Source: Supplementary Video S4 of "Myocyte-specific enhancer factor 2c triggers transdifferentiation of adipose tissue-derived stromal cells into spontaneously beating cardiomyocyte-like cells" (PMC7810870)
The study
The authors isolate the stromal vascular fraction, a mixed cell population, from the inguinal subcutaneous fat of adult C57BL/6J mice. They grow it as a primary culture on uncoated plastic in a minimal medium (IMDM, 10% serum, 2-mercaptoethanol) without added cytokines or growth factors, and follow what kinds of cells appear over four weeks.

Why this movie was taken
It is part of the basic description of the unmodified culture, filmed live at successive ages; this one is probably day 20, at higher magnification. It is a single-panel, greyscale phase-contrast view with no fluorescent marker and no drug treatment described. No clock or scale bar is visible in the frames seen, and the frame interval and pixel size are not stated for this movie.

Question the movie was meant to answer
Do any cells in the field move or change shape over the recording, and if so which ones, where, and with what timing relative to each other?

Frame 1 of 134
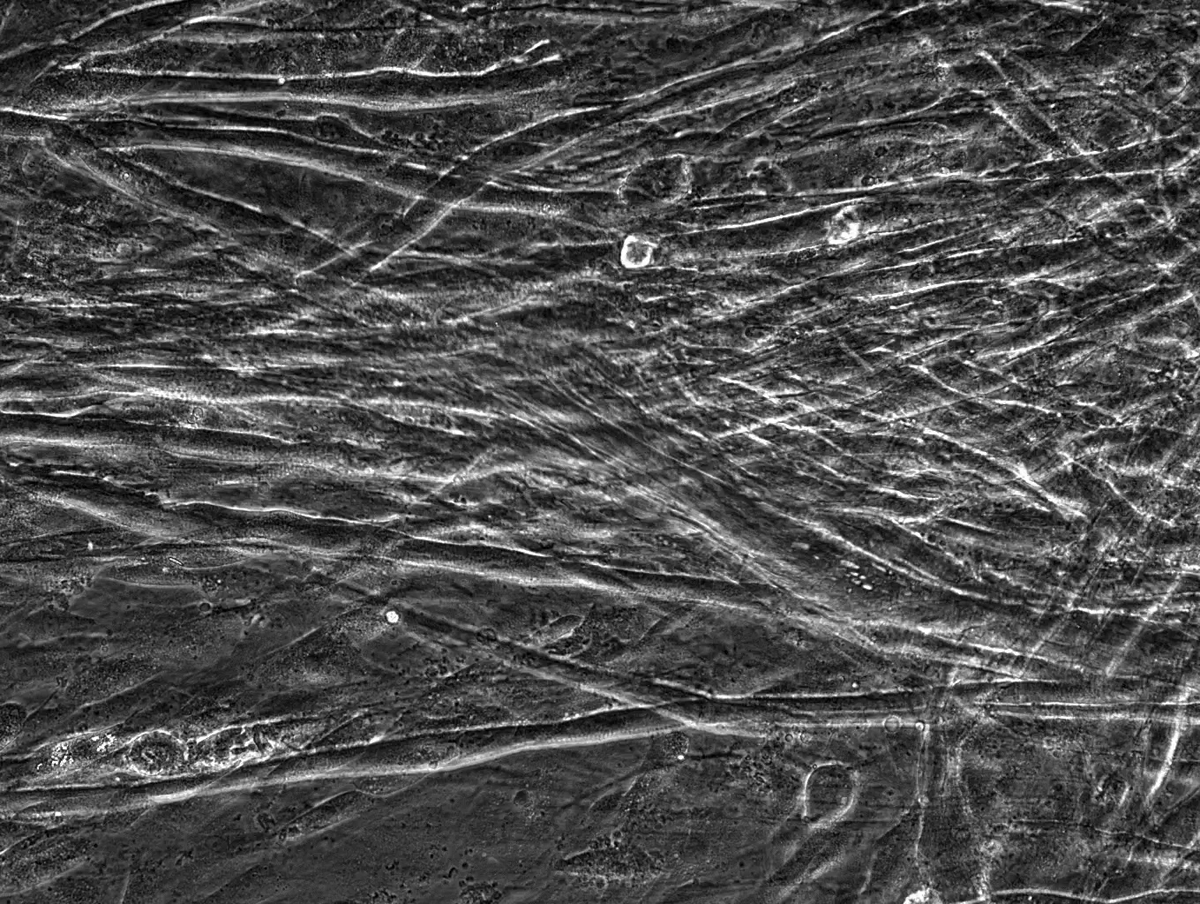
The stromal vascular fraction is what remains of fat once the mature adipocytes are removed: adipose progenitors, fibroblasts, endothelial cells, pericytes, smooth muscle and immune cells. On plastic, in serum without added factors, the adherent stromal cells usually expand, crowd, align with one another and lay down matrix, and some may differentiate. By this age, probably day 20, they have built a dense, multilayered sheet. Long, phase-bright-edged cells run in parallel bundles that cross at angles and converge on a thick, streaked-looking band through the centre, while flatter, well-spread cells occupy the thinner region below. A granular cell packed with refractile vesicles lies there, perhaps storing lipid or degenerating, and two rounded, bright cells sit on the upper sheet, perhaps loosely attached, dividing or dying.

The long, thick straps could be myotube-like or other contractile cells, or simply bundled fibroblasts; without a marker, shape cannot decide. The band's core is softer than the sharply resolved cells around it, so its lengthwise streaks may be motion smear rather than stress fibres, matrix or sarcomeres, a hint that the band is already moving. Contractile cells should shorten and relax repeatedly, coupled neighbours should do so together, and passive ones should only be tugged. A single frame shows organisation and alignment, but cannot prove activity.

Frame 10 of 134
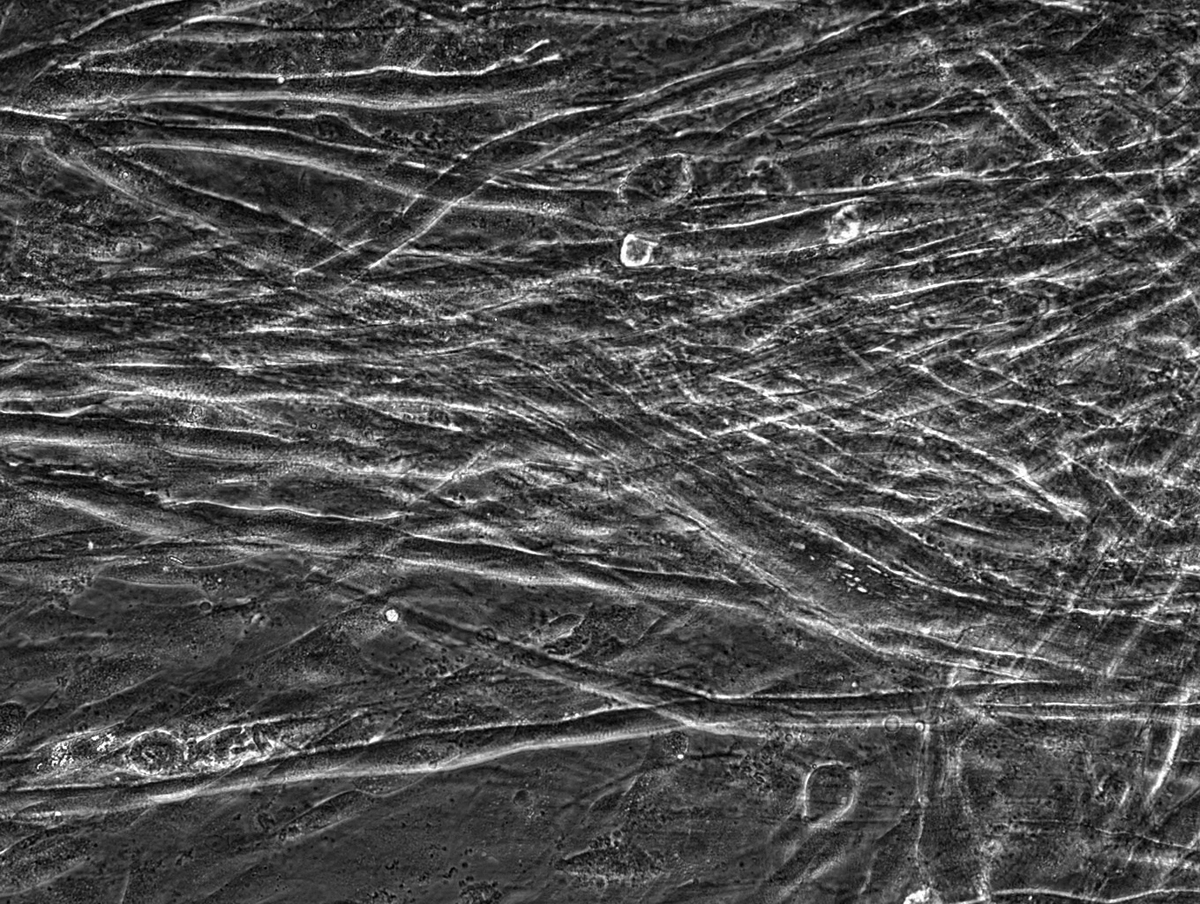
The central band completes one contraction and relaxes, the first clear mechanical activity. The streaked opening frame catches it in the shortening stroke: its crossing cells move still farther along the band's diagonal by frame 2, hold that position to about frame 5, then slide back and are nearly at rest by frame 10. The sharpening after the first frame is therefore the hold of the shortened state, not recoil, and recoil is the slower movement that follows. A brief calcium rise driving actomyosin shortening, then calcium clearance while stretched matrix and neighbours pull the band out, would probably give this shape; crawling would not reverse.

The small refractile inclusions farther along the band move nearly as far as the core, away from it, and return about a frame later. Tissue there is thus part of the contracting unit and perhaps last to let go.

The rounded cell nearest the core is carried about a quarter as far and the long straps above it less, both in step with the band, as expected of passive towing. The granular cell stays put, so this is not stage drift. One contraction cannot establish a beat.

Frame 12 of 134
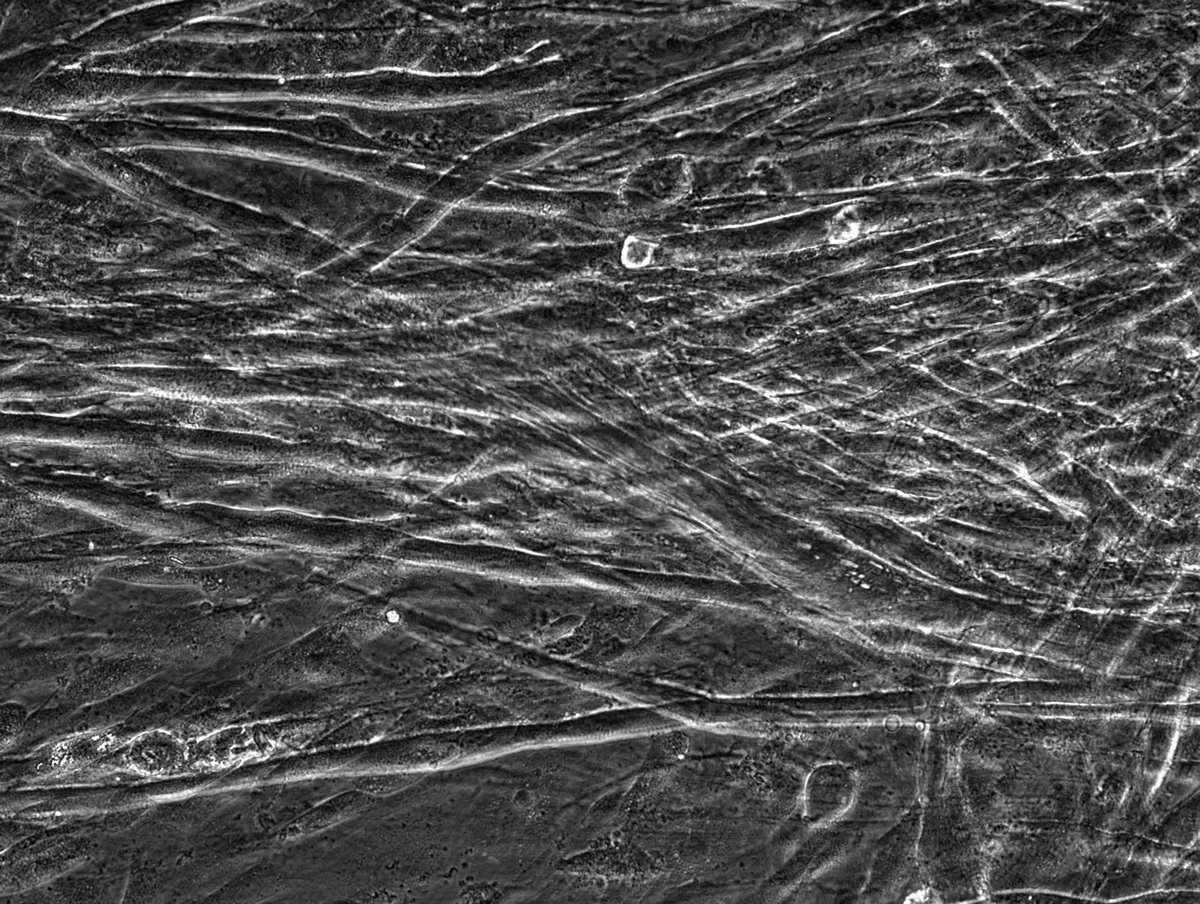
The central band contracts a second time from the same place, which makes repeated contraction more likely than a single release of tension. Its crossing cells are sharp at frame 11 and by frame 12 are blurred and driven along the band's diagonal, already most of the way to the first contraction's extent. The inclusions farther along the band are carried by a comparable amount, away from the core, so the shortening is not confined to the blurred tissue. The probable cause is a calcium-triggered burst of actomyosin shortening. The returning streaks lie along the direction of motion, so smear explains them at least in part.

The rounded cell nearest the core and the straps above it shift a little in step with the band and are probably towed, while the granular cell stays put. Around frames 10 and 11 there is also a much weaker tug, with the band relaxed: tissue on the far-end side of the field is drawn slightly outward. It may come from another contractile region beyond the field.

Whether one cell or several drive the band is unclear, and two contractions cannot establish a regular rhythm.

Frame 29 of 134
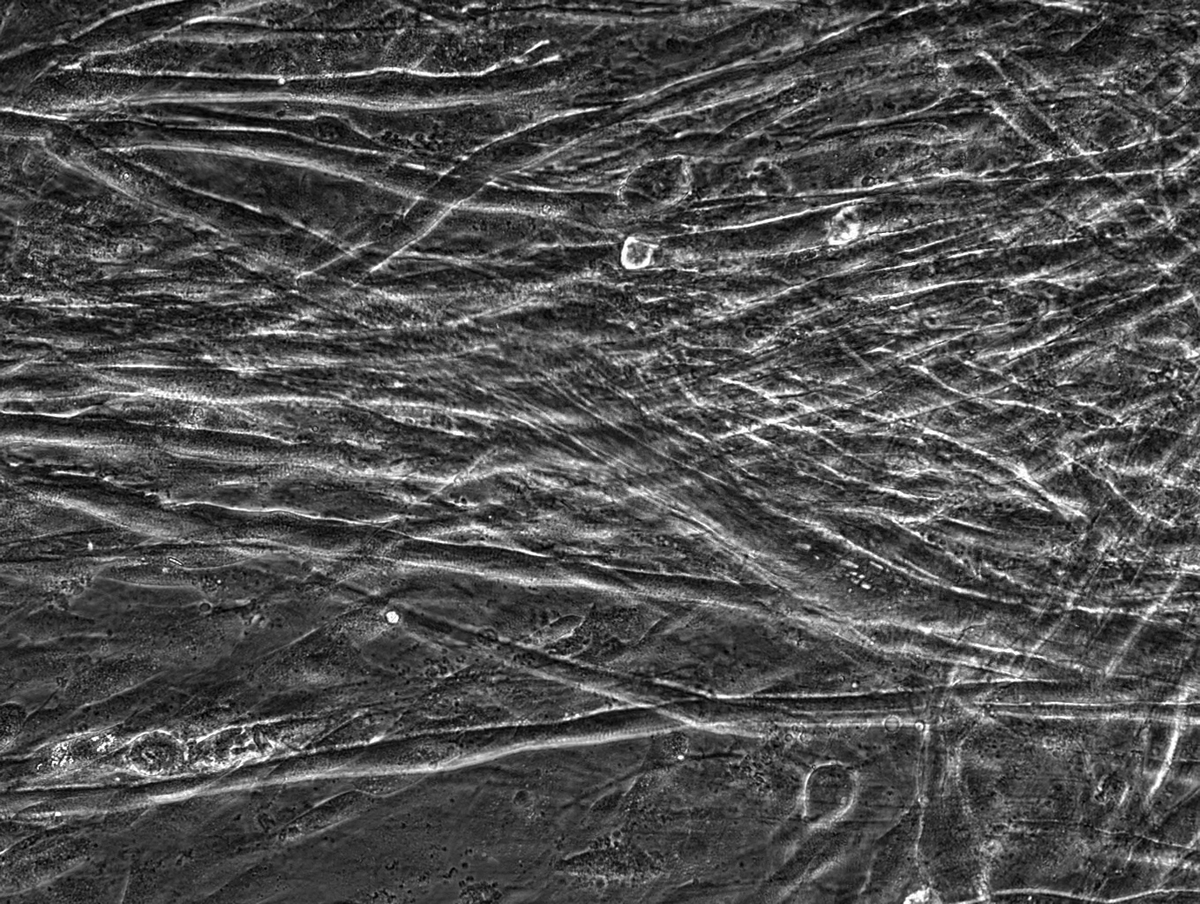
The central band is now contracting repeatedly and, over these few cycles, almost regularly. After the stroke at frame 12 its crossing cells stay shortened through about frames 13 to 15 and ease back by frame 19 or 20. They shorten again at 21, hold to 24, ease through 27 or 28, and are driven out once more at 29. Onsets are nine and eight frames apart; without a known frame interval there is no rate. Each stroke takes about a frame, but shortening is held for several and the next stroke arrives before relaxation is complete, so there is almost no quiet phase.

The band comes back toward almost the same arrangement each time, so the displacement is elastic and reversible, unlike crawling or slow fibroblast traction. The likely cause is spontaneous, pacemaker-like depolarisation and calcium release. In clusters grown from mouse fat stroma in semi-solid medium, thick multinucleated tubes beat spontaneously, some in synchrony, and stop without external calcium (PMC4206990), so cells of that kind are candidates.

The nearby rounded cell and the upper straps are displaced in step, by roughly a third of the core's movement or less, and the granular cell not at all. Displacement that fades with distance fits towing rather than separate activity.

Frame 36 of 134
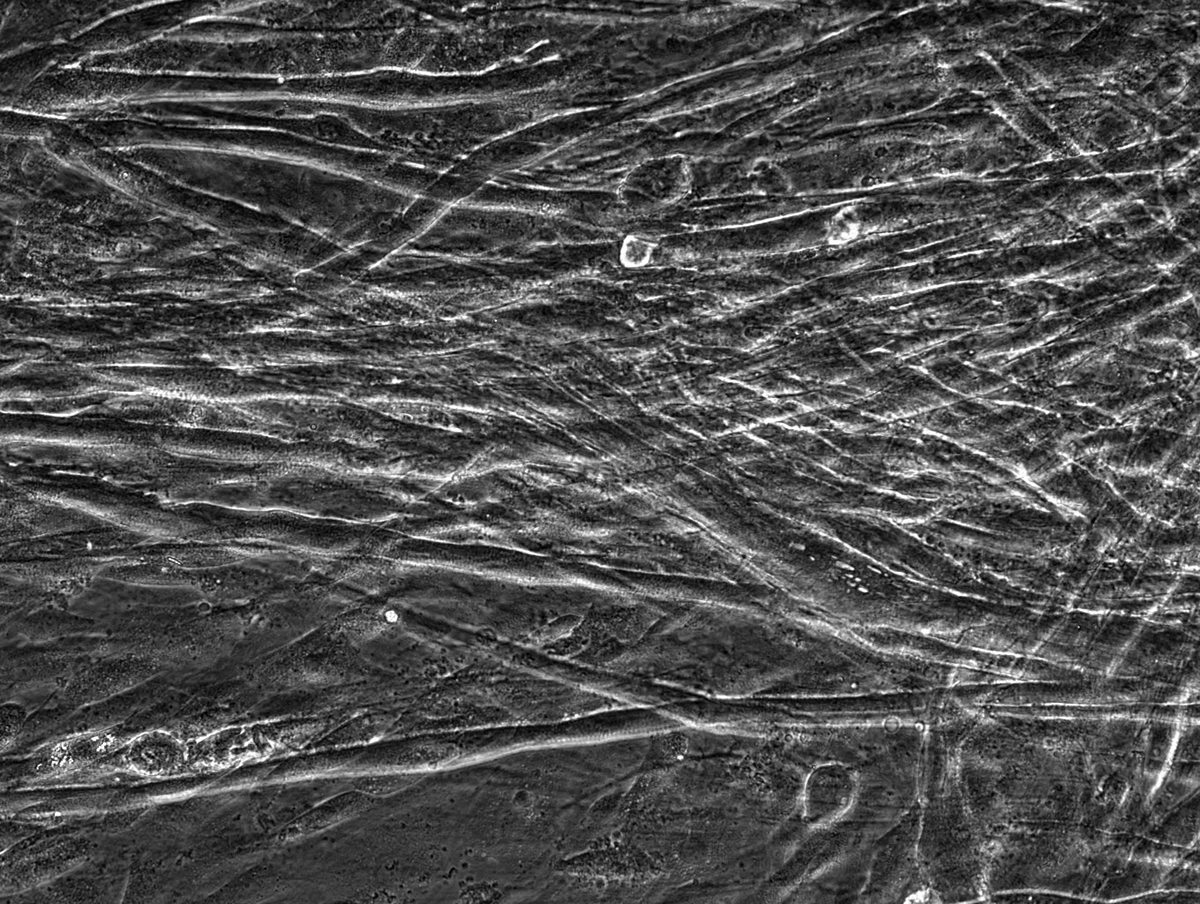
The central band completes the contraction that began at frame 29 and then relaxes. Its crossing cells shorten further to frames 30 and 31, so the loss of smear marks the hold of the shortened state rather than relaxation. They then slide back steadily, pass about half the displacement near frame 34, and by frame 36 have recovered roughly four fifths of it, with fine edges across the core resolved again. The cycle is asymmetric: a fast stroke, a short hold and a relaxation of several frames. That would fit a short calcium rise driving actomyosin shortening, then calcium being pumped back into stores while stretched neighbours and matrix draw the band out.

The inclusions farther along the band return about a frame behind the core, as after the first contraction. Cells near that end may release tension last, or the tissue there may be more compliant.

No second stroke interrupts this relaxation. The rounded cell near the core and the upper straps return in step with the band, while the granular cell stays put, so towing still explains the neighbours.

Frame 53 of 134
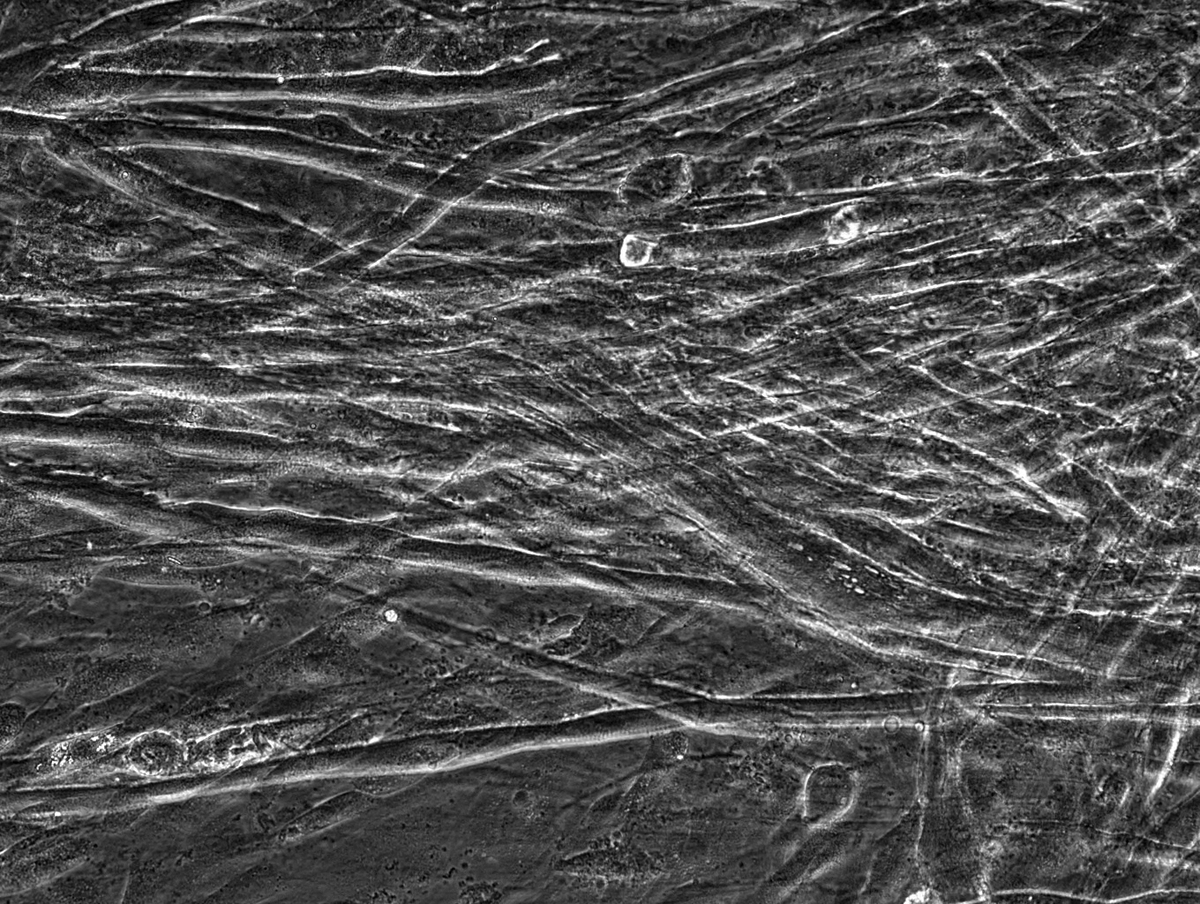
The central band pauses. It finishes relaxing by about frame 43 and makes no contraction from then to frame 53; no stroke, hold or relaxation tail interrupts the return. At eight- or nine-frame spacing, contractions were due near frames 37 to 38 and again near 46, so the pacemaker has skipped them, or its calcium releases were too weak to shorten the band. The crossing cells settle into a stable resting arrangement, which shows that earlier displacement was elastic, with no net crawling or progressive traction.

While the band rests, the weak outward tug seen around frames 10 and 11 recurs at frames 40 to 41 and 48 to 49. Tissue on the far-end side of the field is drawn slightly outward, by about a tenth of a band contraction, and eases back over three or four frames. The same pattern returning while the band is silent suggests a second, independent contractile source, probably outside the field, whose pull travels through the sheet.

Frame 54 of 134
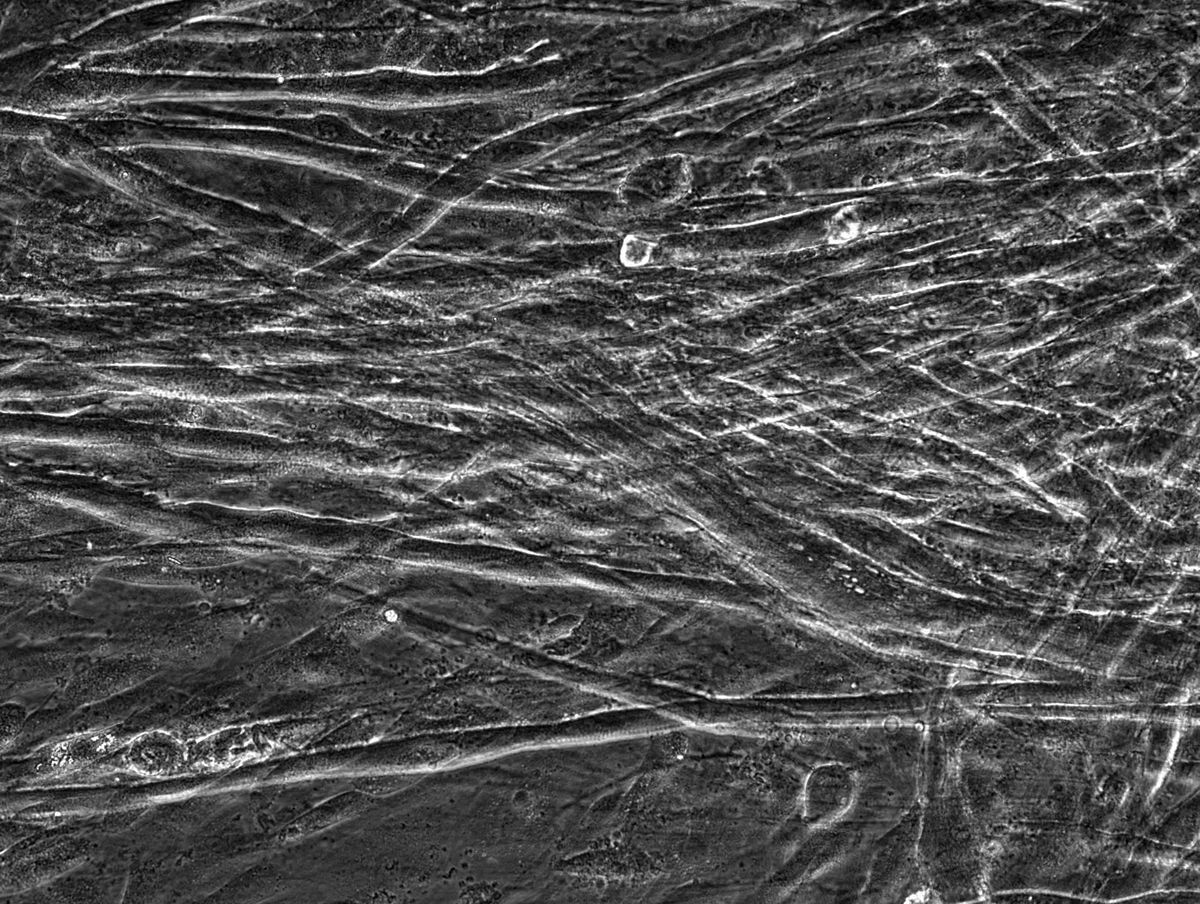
The central band is still resting. From frame 53 to frame 54 its crossing cells stay sharp, and neither they nor the refractile inclusions farther along the band shift measurably. Earlier strokes displaced the core within a single frame, so strong shortening has not begun. The contractile cells are probably at low calcium and resting tension, held at their usual length by neighbouring cells and matrix.

The pause now spans more than two of the earlier eight- or nine-frame cycles, so an even, uninterrupted pacemaker is unlikely. The outer straps, rounded cells and granular cell are also unchanged, as expected if their earlier movements were towed by the band.

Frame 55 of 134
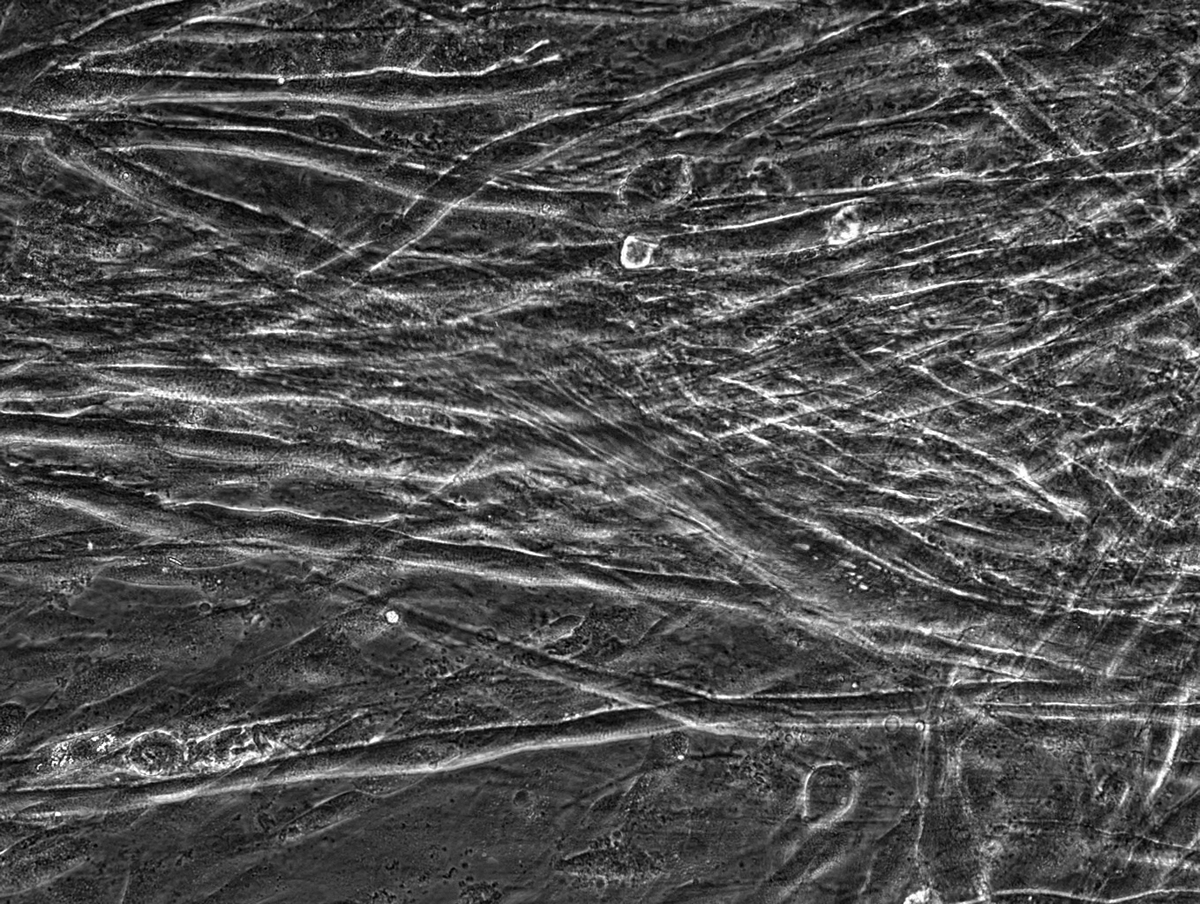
The central band contracts again after its long pause, going from rest to strong movement within one frame. Its crossing cells, sharp at frame 54, streak along the same diagonal, and the smear runs from the core down the band. The stroke comes 26 frames after the one at frame 29, with no contraction between. Firing is therefore intermittent, with runs of activity and silent gaps, rather than a continuous even rhythm.

The abrupt onset fits a calcium-triggered actomyosin twitch better than slow fibroblast traction. The inclusions farther along the band move nearly as far as the core in the same frame, and away from it, so tissue is not being drawn in toward the core. Core and inclusions together shift toward the band's far end, which suggests that much of the force arises there and that the most blurred region is at least partly towed.

The rounded cell nearest the core moves about a quarter as far, and the upper straps slightly, in the same frame; both are probably pulled. The granular cell stays still.

